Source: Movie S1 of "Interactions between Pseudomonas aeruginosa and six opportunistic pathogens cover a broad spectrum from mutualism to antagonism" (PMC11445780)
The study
The authors grow the opportunistic pathogen Pseudomonas aeruginosa alone or mixed 1:1 with one of six other human pathogens on agarose pads, and follow the bacteria from single cells to microcolonies by time-lapse microscopy. They measure colony area, shape and growth direction over time, and compare mixed cultures with single-species cultures.

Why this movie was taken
It is the representative co-culture of P. aeruginosa with Acinetobacter baumannii. P. aeruginosa PAO1 carries a constitutively expressed, chromosomally integrated GFP and appears green; A. baumannii (DSM30007) is untagged and is seen only in phase contrast, as dark cells. One panel overlays phase contrast (grey) and the GFP channel (green), after drift correction. Both species were taken from exponential phase and placed at low density on pads with nutrient-reduced tryptic soy broth (70%) at 37°C. One frame every 5 min for about 10 h; the printed clock is hours:minutes:seconds. Scale bar 10 µm.

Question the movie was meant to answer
How do colonies of the two species grow and what shapes do they take when they share a surface, and what happens if they come into contact?

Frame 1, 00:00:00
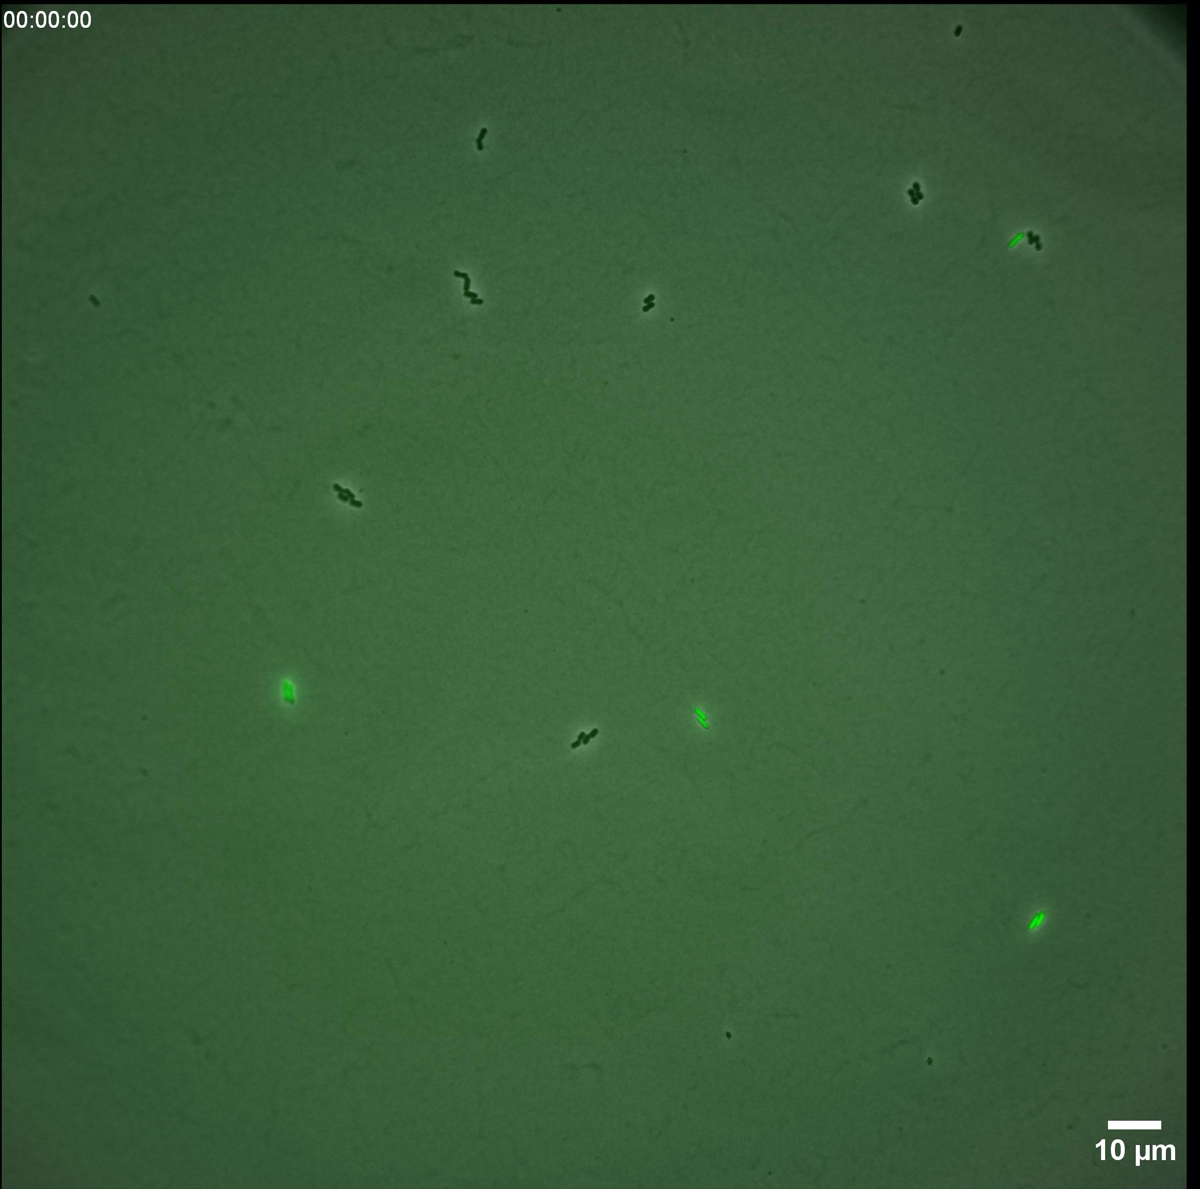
Two Gram-negative opportunists are starting from a few founder cells each, held between agarose and glass, where growth by elongation and fission first spreads each lineage as a flat sheet. A colony's shape then depends on how daughters stay attached, slide or push past one another. P. aeruginosa is a slim rod with a polar flagellum and type IV pili, which can pull cells across surfaces. A. baumannii is a shorter, plumper coccobacillus without flagella, though many strains twitch with pili. In other work both species carry type VI secretion systems, which kill only on contact, and P. aeruginosa also releases diffusible inhibitors. The experiment therefore asks whether neighbours affect each other at a distance, only on touching, or merely by competing for space and nutrients.

Both species are still in the first divisions, and nearly all the surface is free. Constitutive GFP marks P. aeruginosa at four sites, mostly as cells lying side by side, so daughters have probably already slid alongside each other after division. The unlabelled A. baumannii cells form pairs and short zigzag chains of about two to four, suggesting daughters that remain joined near their poles and bend at the junction. Most founders sit tens of micrometres apart, but at one site P. aeruginosa lies almost against an A. baumannii cluster, so contact there should come early.

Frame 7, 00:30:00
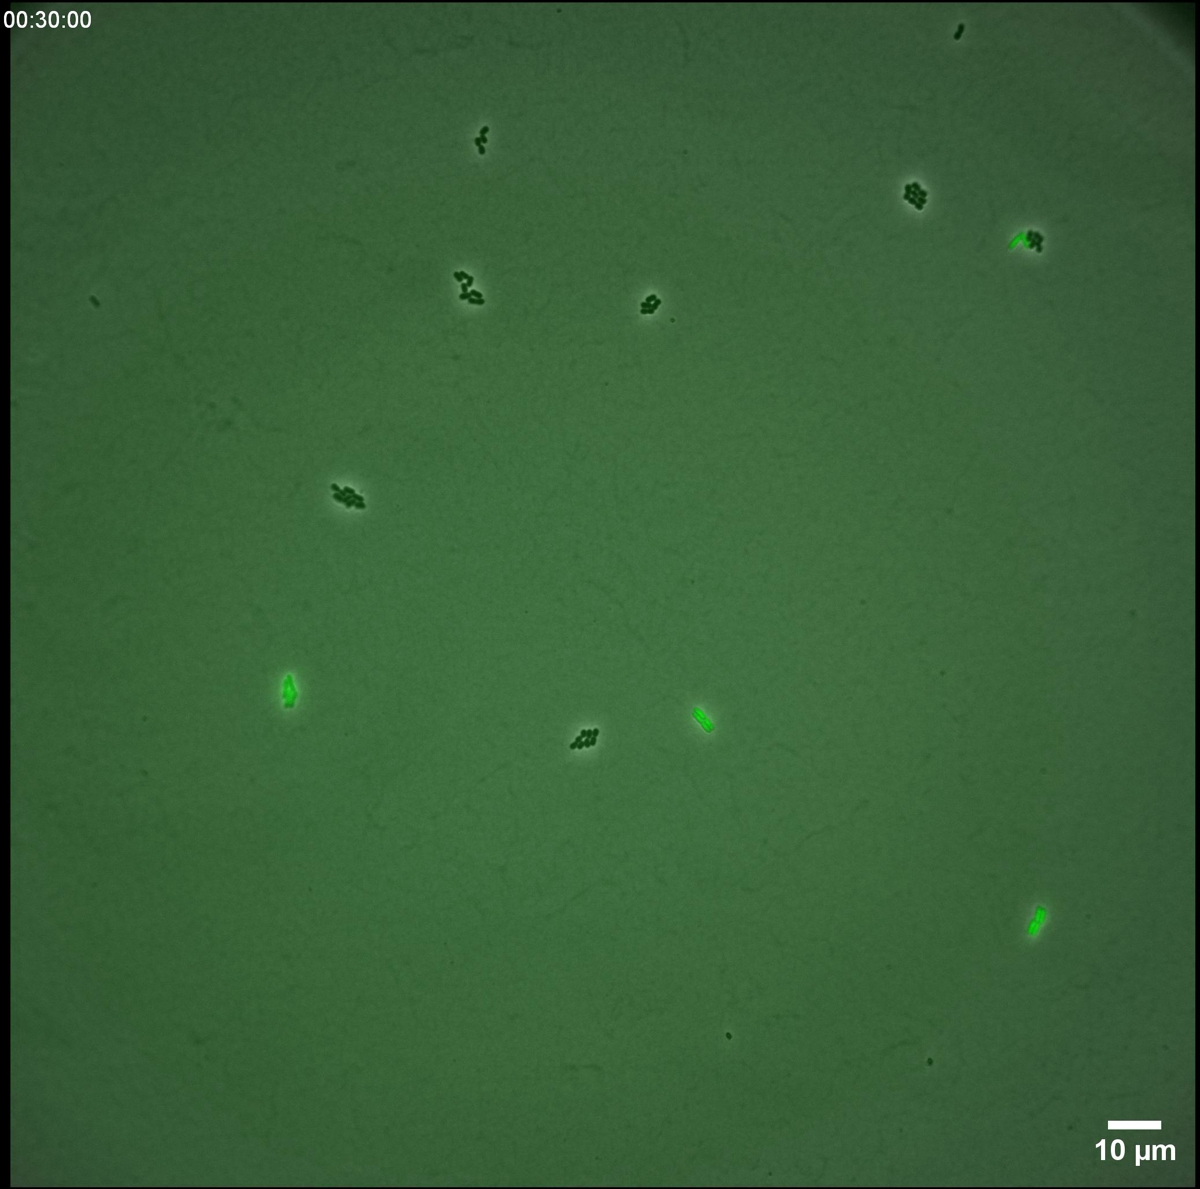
Both species are in active growth without an evident lag. Most A. baumannii groups gained cells, one going from about four cells to eight, and their patches spread by half or more, which suggests a doubling time of about 40 to 45 minutes. Growth is already reshaping their colonies: new daughters buckle and fold back beside their siblings, so zigzag chains fill in sideways into compact patches. Poles that stay linked while short cells elongate would produce this folding, though adhesion between cells could also help.

P. aeruginosa is elongating and dividing too, but its slender daughters stay largely aligned, so its groups lengthen along the cell axis.

At the close pair, P. aeruginosa now forms a bent pair whose inner end has touched the A. baumannii cluster since about 00:15. That cluster is still adding cells, so there is no sign of rapid contact killing. One isolated, faint unlabelled cell, far from P. aeruginosa, did not grow and may be dormant or damaged.

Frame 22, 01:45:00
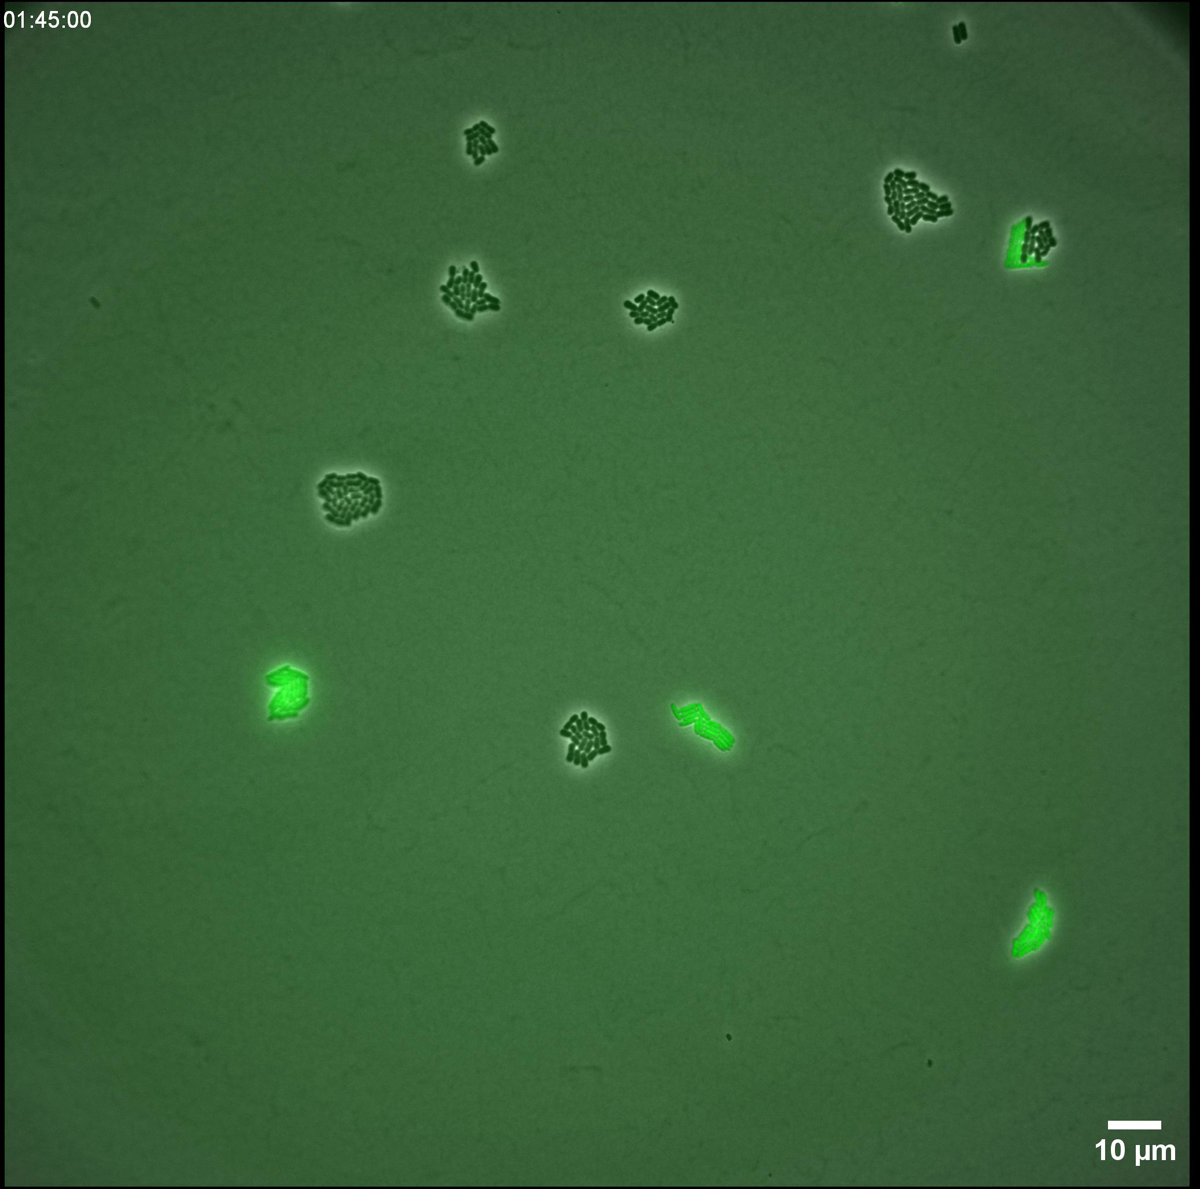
Both species keep growing exponentially as single-layered sheets, and the difference in shape between them is sharpening. Most A. baumannii groups have expanded roughly four- to fivefold, implying doubling in about 32 to 39 minutes, slightly faster than in the first half hour. Their short cells point in many directions, so growth pushes outward on all sides and the former chains become compact, rough-edged patches. One unlabelled founder lags far behind: it was a single cell and has divided only once, and its two daughters now lie side by side, each lengthened to about 4 µm without dividing again. Division may be failing there while slow growth continues.

P. aeruginosa rods instead form aligned rafts. As they lengthen, drag and crowding probably compress them until they buckle: one raft kinks late in the interval, another curves into a crescent, and a third is broader and notched.

At the contact site, P. aeruginosa packs parallel to the A. baumannii border, with a strip extending along a second side. Steric guidance could explain this alignment. A. baumannii still multiplies there, with no visible lysis, although slight inhibition cannot be excluded.

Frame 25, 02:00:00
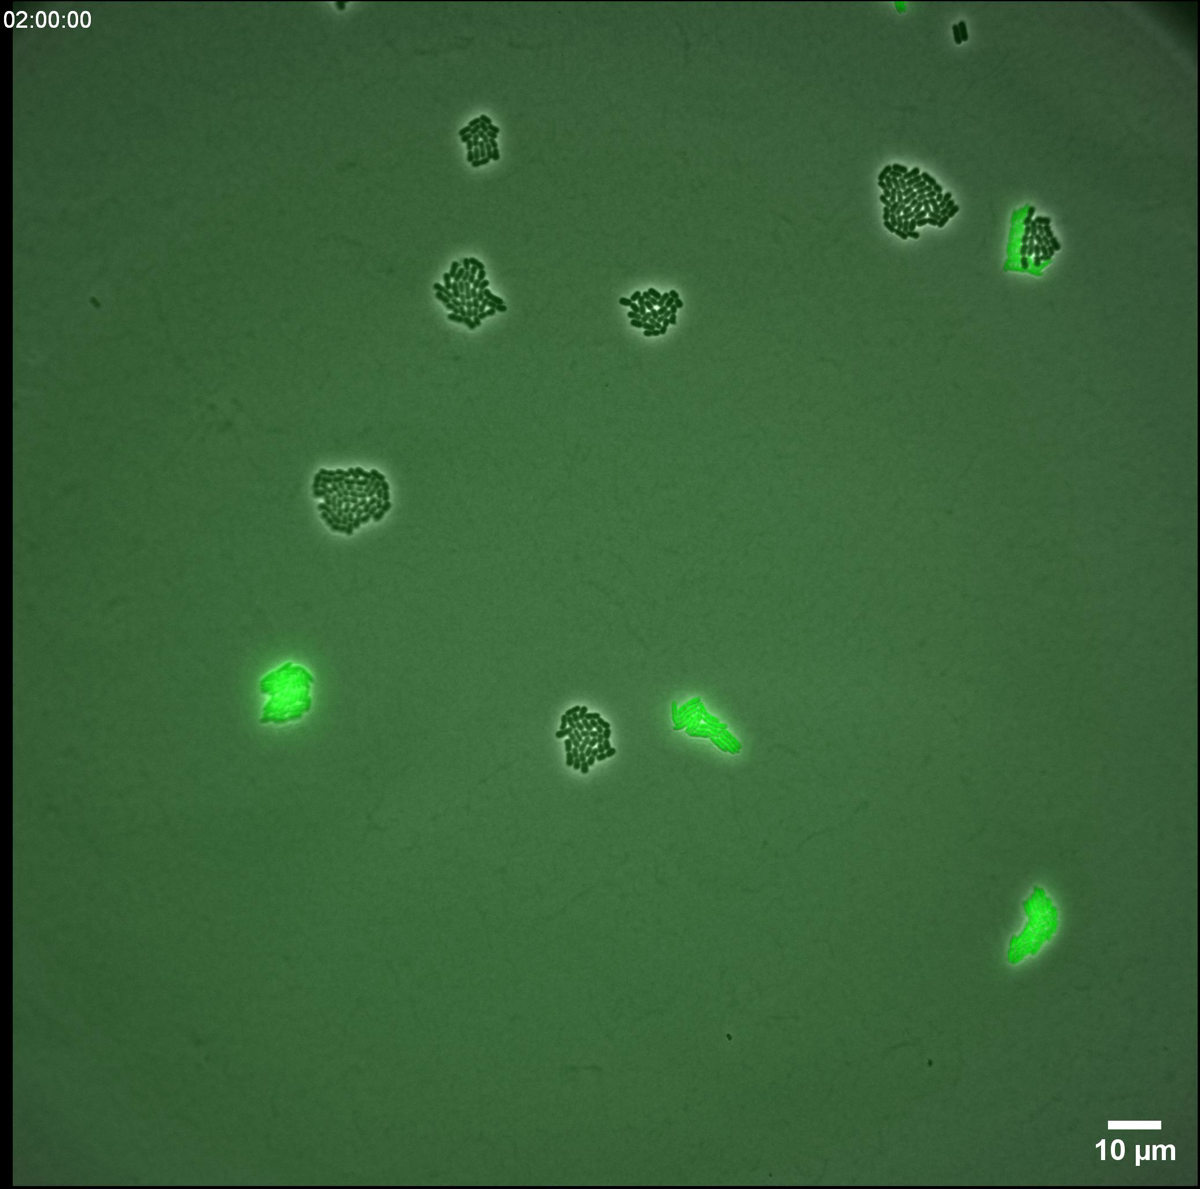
Both species are growing at close to their fastest, but they use the added length differently. Isolated A. baumannii patches enlarge by nearly half in 15 minutes, a doubling time just under 30 minutes. Their variously oriented short cells keep them compact; small gaps inside some patches suggest that loose packing relieves part of the pressure. The slow unlabelled pair still has two cells, which lengthen slightly without dividing, so it may be stressed.

P. aeruginosa gains about 35 to 40%, slightly less than A. baumannii. Its notched colony enlarges while the notch stays open, and the kinked raft widens at its bend, as expected if growing rods buckle and slide apart. The crescent thickens but stays curved.

At the contact site, the P. aeruginosa flank lengthens along the A. baumannii border more than it widens, probably because neighbours guide growth toward free surface at the ends. A. baumannii keeps adding cells there too, and no lysis is visible, although its rate cannot be compared closely with the isolated patches. Another P. aeruginosa colony now grows into view not far from the slow pair.

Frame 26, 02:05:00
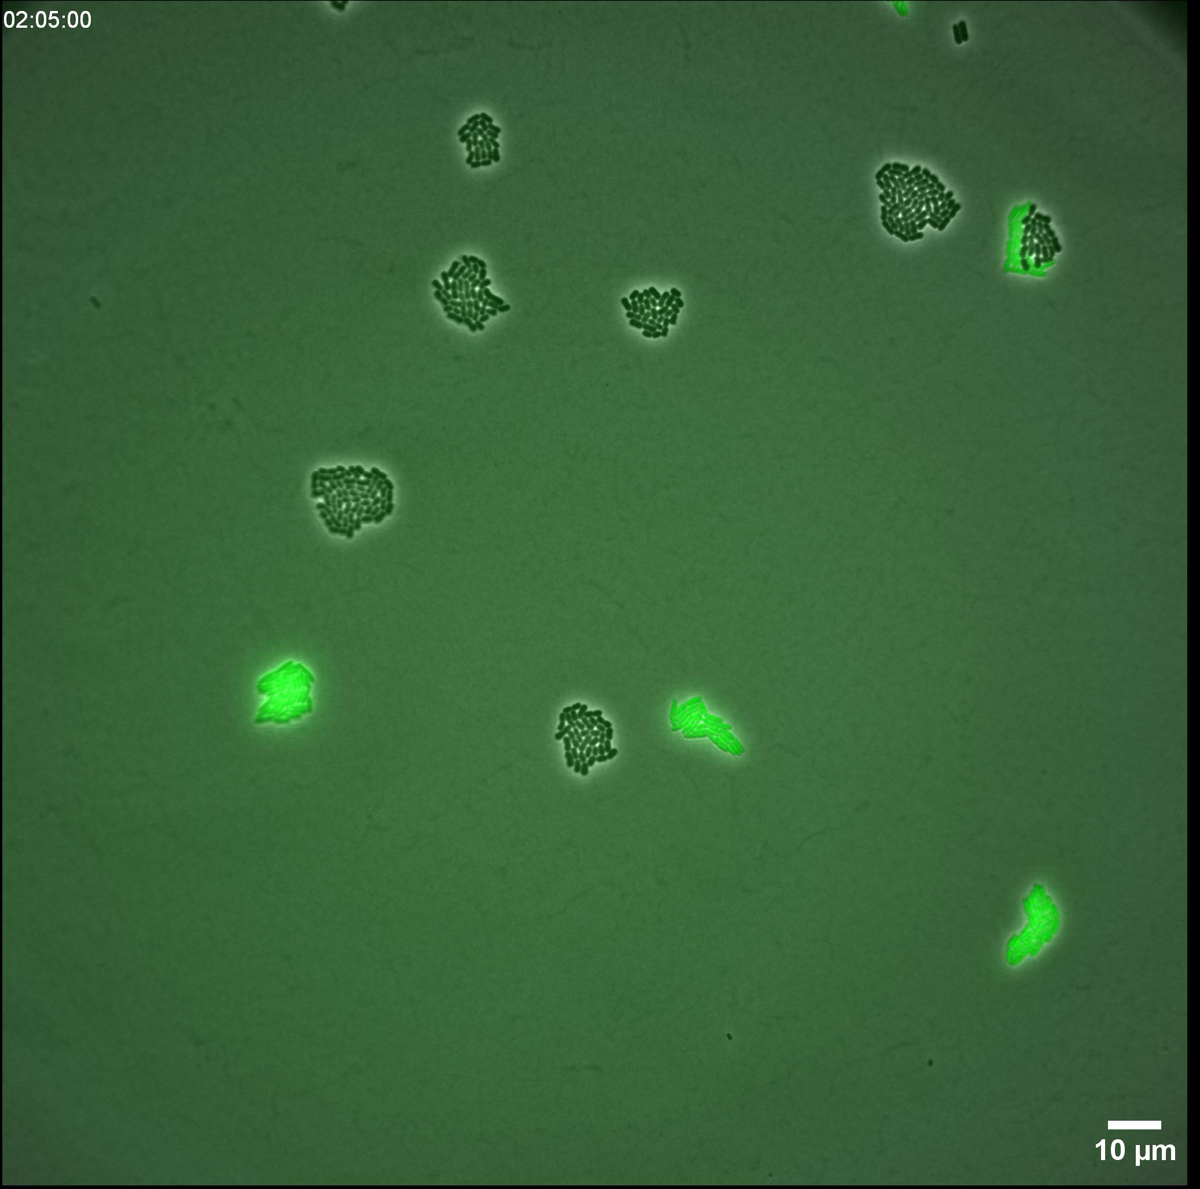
Both species simply continue growing over these five minutes, with no new contact or visible lysis. The larger A. baumannii patches widen slightly on most sides, by roughly 12 to 17% in area, which is what a doubling time of 25 to 30 minutes predicts. Their short cells pass that growth outward in many directions, so the patches keep their outlines and even their small edge gaps.

The notched P. aeruginosa colony lengthens more along its rods than across them. The rods on either side of the notch push outward while the notch itself stays open. Because aligned rods elongate along their long axis, neighbouring files probably slide past one another faster than cells move sideways into the gap.

At the contact site, P. aeruginosa still lines the A. baumannii border, and both change too little to separate confinement from mild inhibition. The slow pair remains two cells.

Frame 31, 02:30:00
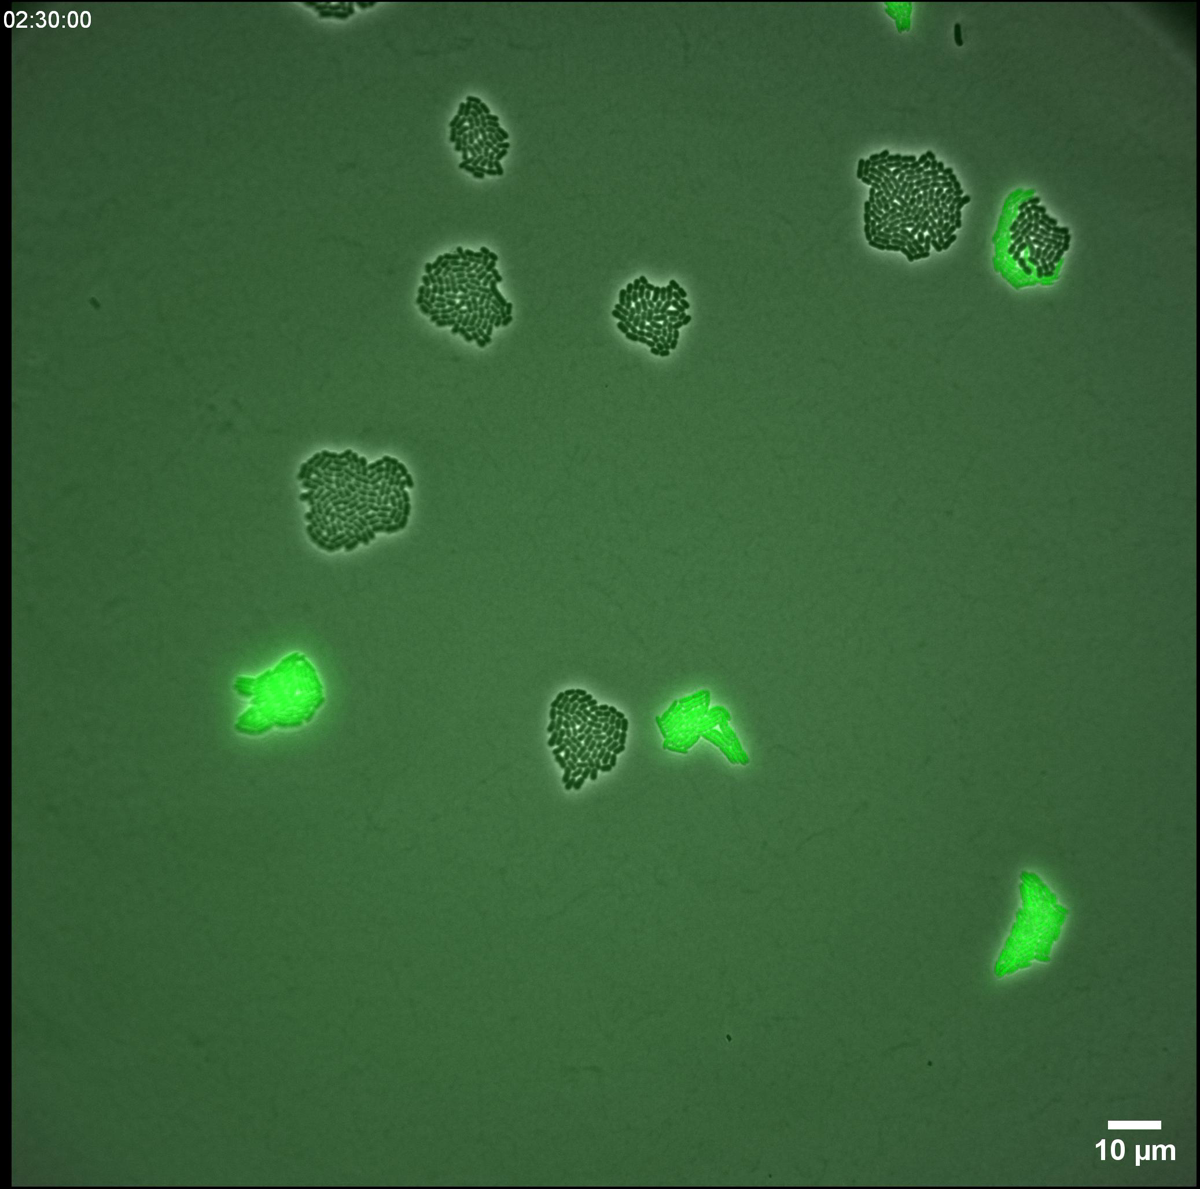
Both species are at their fastest and still differ in how they spend that growth. Isolated A. baumannii patches roughly double in 25 minutes, pushing out all round, though unevenly: the largest patch bulges into two lobes, and small internal gaps persist. P. aeruginosa doubles in about 30 minutes.

In the notched P. aeruginosa colony, aligned files elongate into two prongs and deepen the cleft. The kinked raft splays at its bend into a broad block and a narrow arm, probably relieving compression, while the crescent thickens and straightens.

At the contact site, P. aeruginosa curves around A. baumannii and also enters it: a narrow file of rods is driven between the outer A. baumannii cells, and its tip now lies enclosed among them. Growth pressure from rods behind, with A. baumannii multiplying around the file, would explain this wedging. A. baumannii keeps expanding toward free surface without visible lysis.

One cell of the slow unlabelled pair vanishes between 02:10 and 02:15, leaving only a faint trace, while its sister stays in place. Lysis or detachment could explain this; contact killing cannot, because the nearest P. aeruginosa is many cell widths away.

